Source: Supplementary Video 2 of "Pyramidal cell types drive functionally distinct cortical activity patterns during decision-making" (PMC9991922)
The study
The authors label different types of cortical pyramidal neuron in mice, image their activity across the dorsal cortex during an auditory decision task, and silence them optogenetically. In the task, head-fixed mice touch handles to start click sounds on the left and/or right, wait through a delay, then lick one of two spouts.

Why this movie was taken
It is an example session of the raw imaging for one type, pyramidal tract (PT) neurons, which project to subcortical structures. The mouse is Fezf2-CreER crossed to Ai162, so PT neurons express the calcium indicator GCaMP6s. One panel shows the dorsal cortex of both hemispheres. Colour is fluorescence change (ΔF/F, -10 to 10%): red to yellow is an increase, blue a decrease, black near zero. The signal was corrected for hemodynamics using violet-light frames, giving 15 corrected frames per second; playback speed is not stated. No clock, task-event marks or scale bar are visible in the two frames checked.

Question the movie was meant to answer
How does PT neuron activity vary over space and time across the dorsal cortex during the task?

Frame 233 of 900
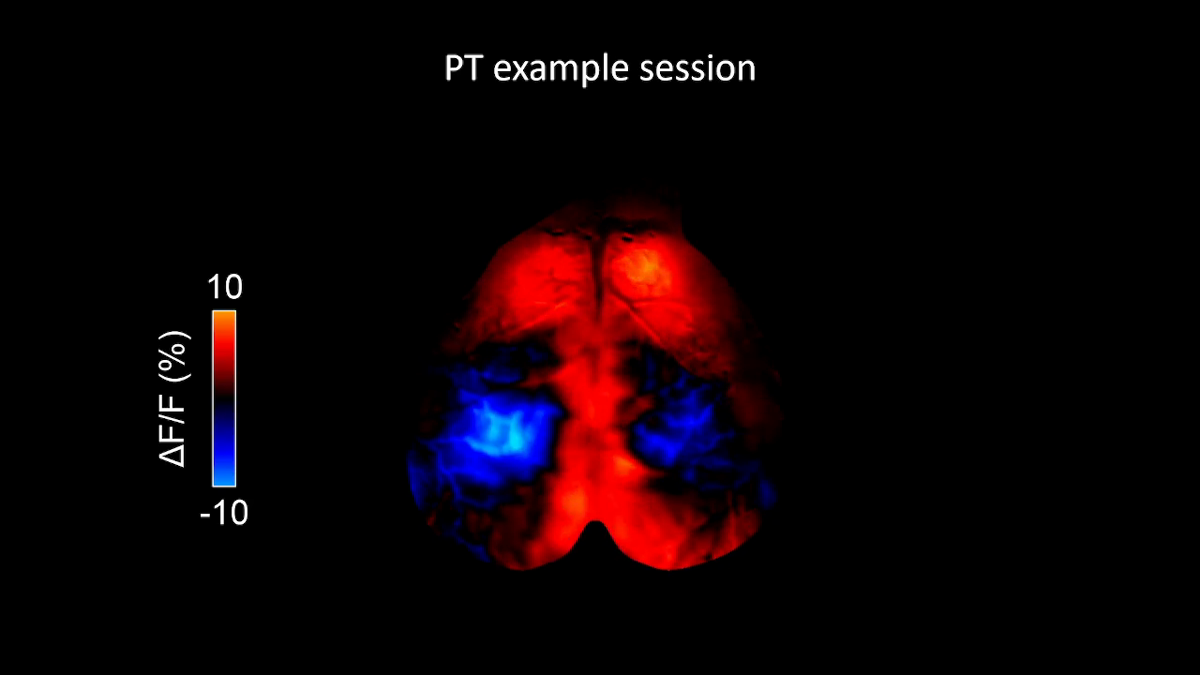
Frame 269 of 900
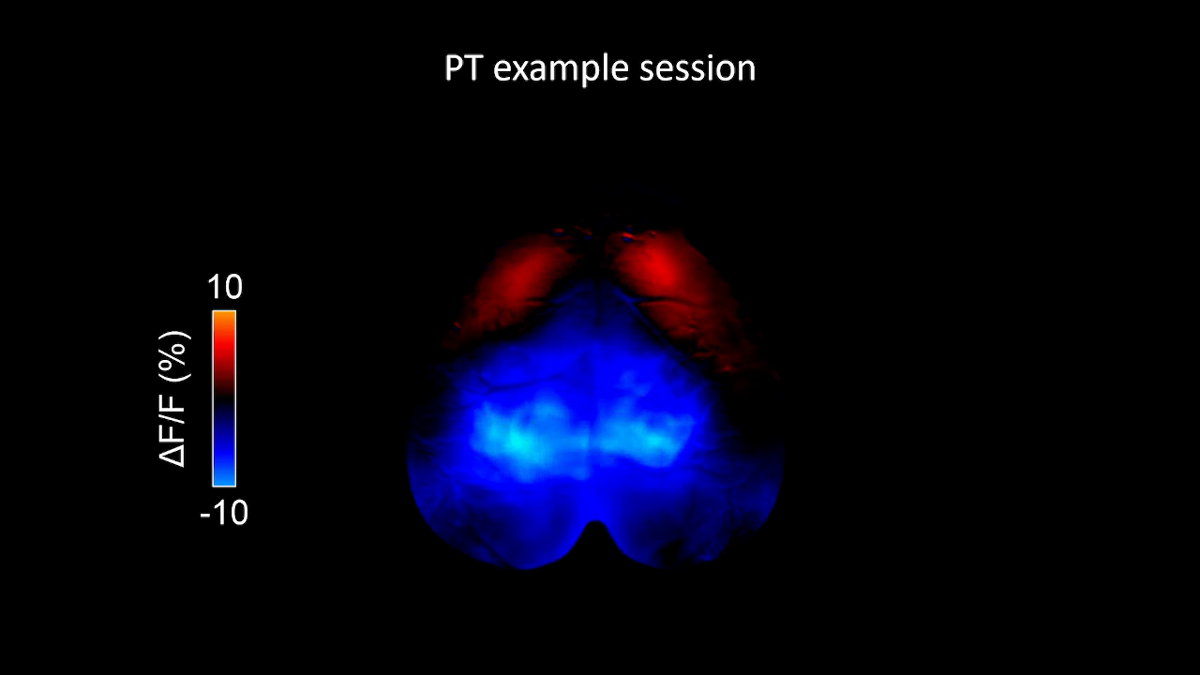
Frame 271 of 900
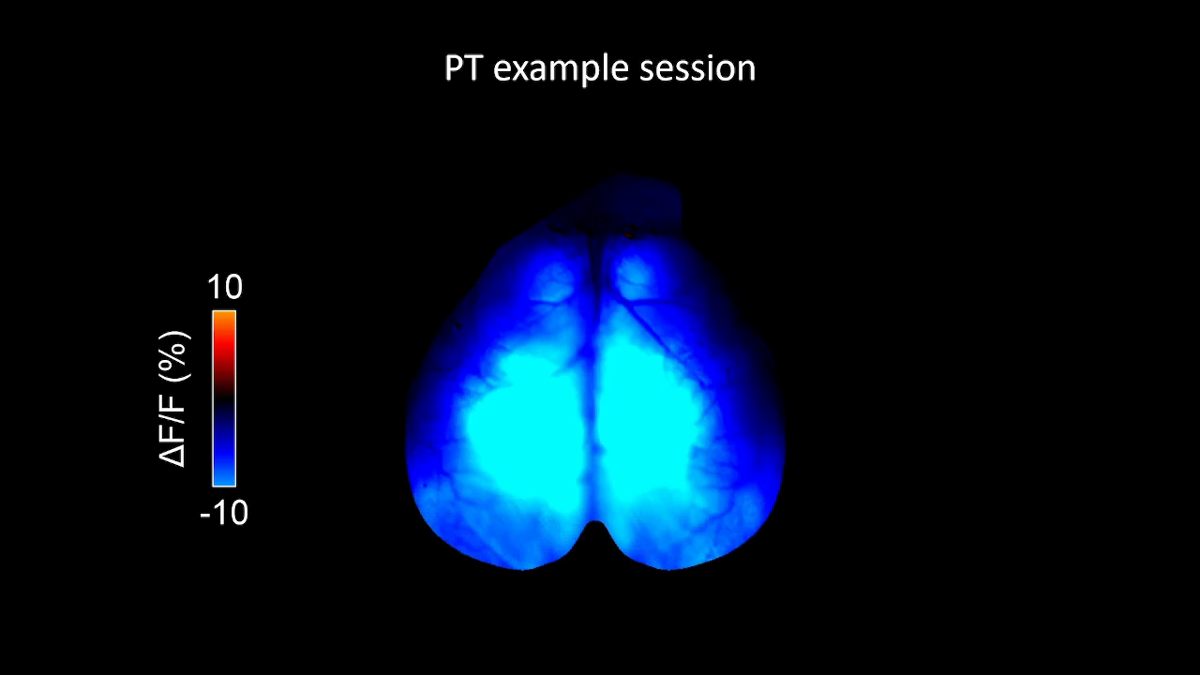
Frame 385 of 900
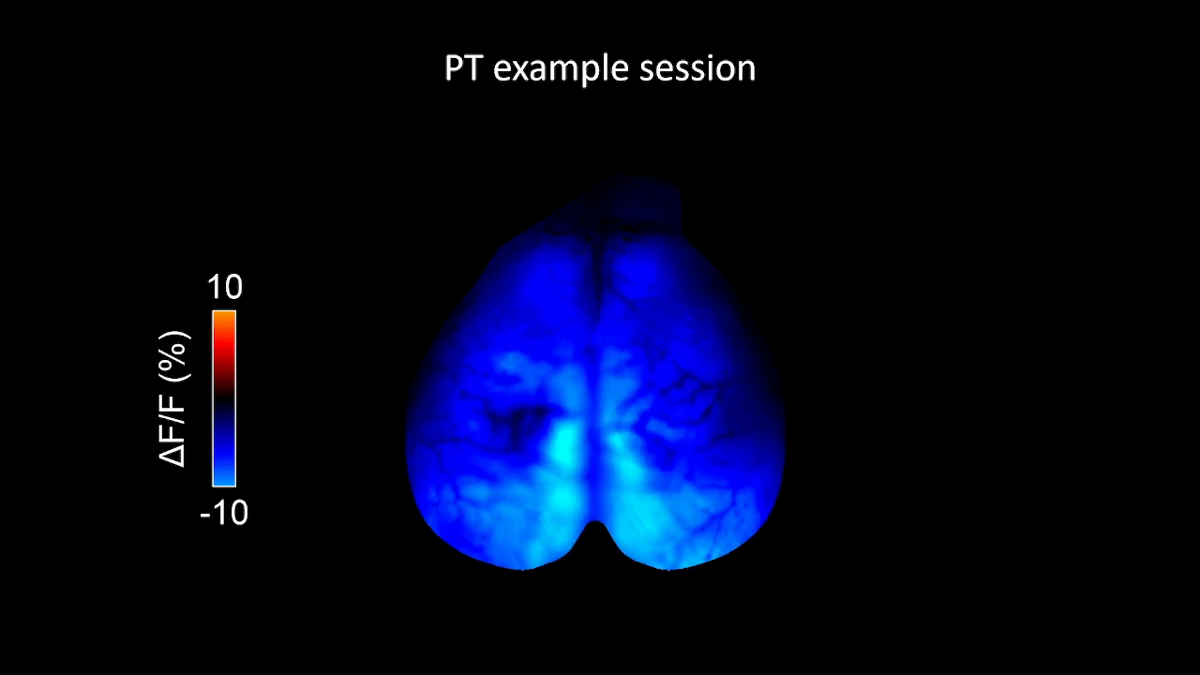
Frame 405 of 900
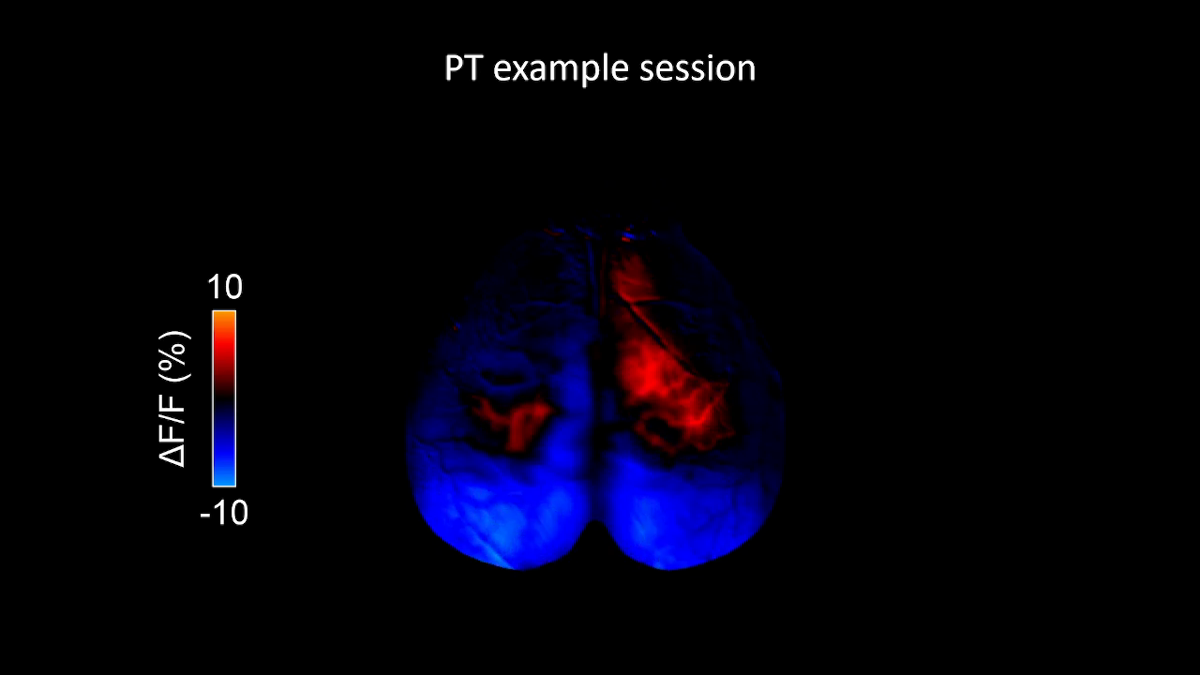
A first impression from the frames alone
Frontal PT activity favours opposite hemispheres at the ends of the first two probable trials. Seen: both probable trials end with paired anterolateral frontal foci still above baseline while posterior cortex falls. The stronger focus is in hemisphere B at 233-269 and in hemisphere A at 541-595, where it is also broader. The notes stress how alike the two end maps are; the remaining difference is the side. Known: anterolateral motor cortex in mice carries lick-direction signals, and PT cells send motor commands to the brainstem. Inference: the shared pattern could be holding or executing a lick, and the side difference could reflect the chosen spout or cued side. Two trials cannot establish this.

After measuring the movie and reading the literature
Frontal motor activity swaps sides between two trials
In one mouse, the front-of-brain motor signal ends one probable trial slightly stronger on one side and the next on the other, but the balance also swaps within both trials, so two endings cannot show which way the mouse chose to lick.

The decisive test cannot be run: the movie carries no choice, click, lick or body signal. Whether the frontal side balance reports the chosen spout is therefore untested here.

What is seen is a real difference in one mouse. Two abrupt cuts, at 269/271 and 595/597, split the movie into three pieces, so the first two "trial ends" are the last frames before cuts. At the anterior frontal focus the image-right side is higher in 19 of 19 sampled frames at 233-269 (mean 2.0 %), and the image-left side in 28 of 28 at 541-595 (1.4 %). Moving the midline does not change this. The reader's anterolateral wording fits less well: in a more lateral patch the trial-1 difference is absent in raw values (+0.17 %) and appears only after correcting for larger signals on the left (-1.0 %). Values at 541 touch the colour ceiling. The broader side is simply the stronger one.

The difference is not confined to endings. The anterior balance reverses in 2 of 3 pieces: left is favoured by 2.5-3.9 % at 165-190, before the first ending, and right at 405-440, before the second. Of seven non-overlapping active windows that are not endings, 3 are at least as lopsided as trial 2's ending; one of these abuts that ending. Against my reading, 3 of 3 endings are that lopsided, and reversals are weak in the gain-corrected lateral patch. Ten windows cannot decide whether endings are special.

Frontal imbalance goes with motor-cortex imbalance in 3 of 3 pieces (r 0.69-0.87) but not with limb cortex (r -0.25 to 0.35). This suggests a shared motor-side fluctuation, though neighbouring areas and light spread could add to it, and simple paw use is not supported. Unlabelled imbalance of both signs also precedes the ends of pieces in EMX and IT sessions, 2 of 3 other movies opened.

The source paper frames both accounts. Left-choice averages are almost symmetric and movement explains most single-trial variance, yet frontal PT cells carry contralateral stimulus and choice signals, the latter surviving movement subtraction in the delay. Contralateral lick coding is also known in tongue-jaw cortex.

I favour an ordinary, probably movement- or state-driven fluctuation (60 %, cause inferred), with chosen or executed lick side a live rival (30 %). The lead is biologically plausible and established in aggregate; these two endings add no test of it. Nothing general is claimed beyond this session.

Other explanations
1. Chosen or executed lick side (about 30 %; untested). For: PT frontal choice weights are contralateral in delay and response and persist in the delay after movement subtraction; 3 of 3 endings are lateralised. Against: left-choice averages are nearly symmetric; PT choice weights are in medial and anterior M2 with negative weights in part of M1, while the trial-2 surge fills M1 (13.2 against 7.7 at 541); the sign flips earlier in both trials. An executed lick is itself a movement, so this overlaps the favoured account.

2. Cued side (about 5 %; untested). For: PT frontal stimulus kernels are side-specific and stay raised for about 1 s (Fig. 5). Against: no click timing; both endings are decays.

3. Display, geometry or gain artefact as the whole cause (about 5 %). For: ceiling at 541, lateral gain 1.36, which does explain the missing raw lateral difference in trial 1 and inflates trial 2. Against: opposite anterior signs in 19 of 19 and 28 of 28 frames, stable to axis and gain.

4. Simple one-sided paw use, a subset of the favoured account: low limb correlation is against it. Face movement cannot be tested.

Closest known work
PMC9991922 (source, opened) is nearest: same cells, task and region. It reports contralateral choice and stimulus preference of frontal PT activity across sessions, near-symmetric averages and dominance of movement. It differs in being event-aligned and cross-validated, and does not describe these trials. Left as new: only the unlabelled single-trial description of a side balance that reverses in 2 of 3 pieces of one movie.

PMC6859494 (opened): tongue-jaw motor cortex encodes lick direction with a contralateral bias and is linked to small preparatory jaw movements. Two-photon, not PT-specific, whisker task.

PMC8285666 (abstract opening only) and PMC10620095 (abstract opening only): delayed or directional licking and frontal activity. PMC6768091 could not be opened and is not used.

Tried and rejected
Fixed gain, tilt or axis error as the whole cause: rejected, signs oppose in 19/19 and 28/28 frames and survive axis and gain changes. Saturation as the cause: rejected for 233-269 and 567-595, which are below the ceiling; 541-555 are lower bounds. Simple paw-linked imbalance: not supported (limb r 0.08, -0.25, 0.35). My first null (126 overlapping windows, 52 % at or above 1.3 %) overstated its sample; replaced by ten non-overlapping windows, which neither establish nor exclude end-enrichment. A frame-duplication clock: no period found, so no epochs assigned. Choice, lick, cue and video regression: cannot be run.

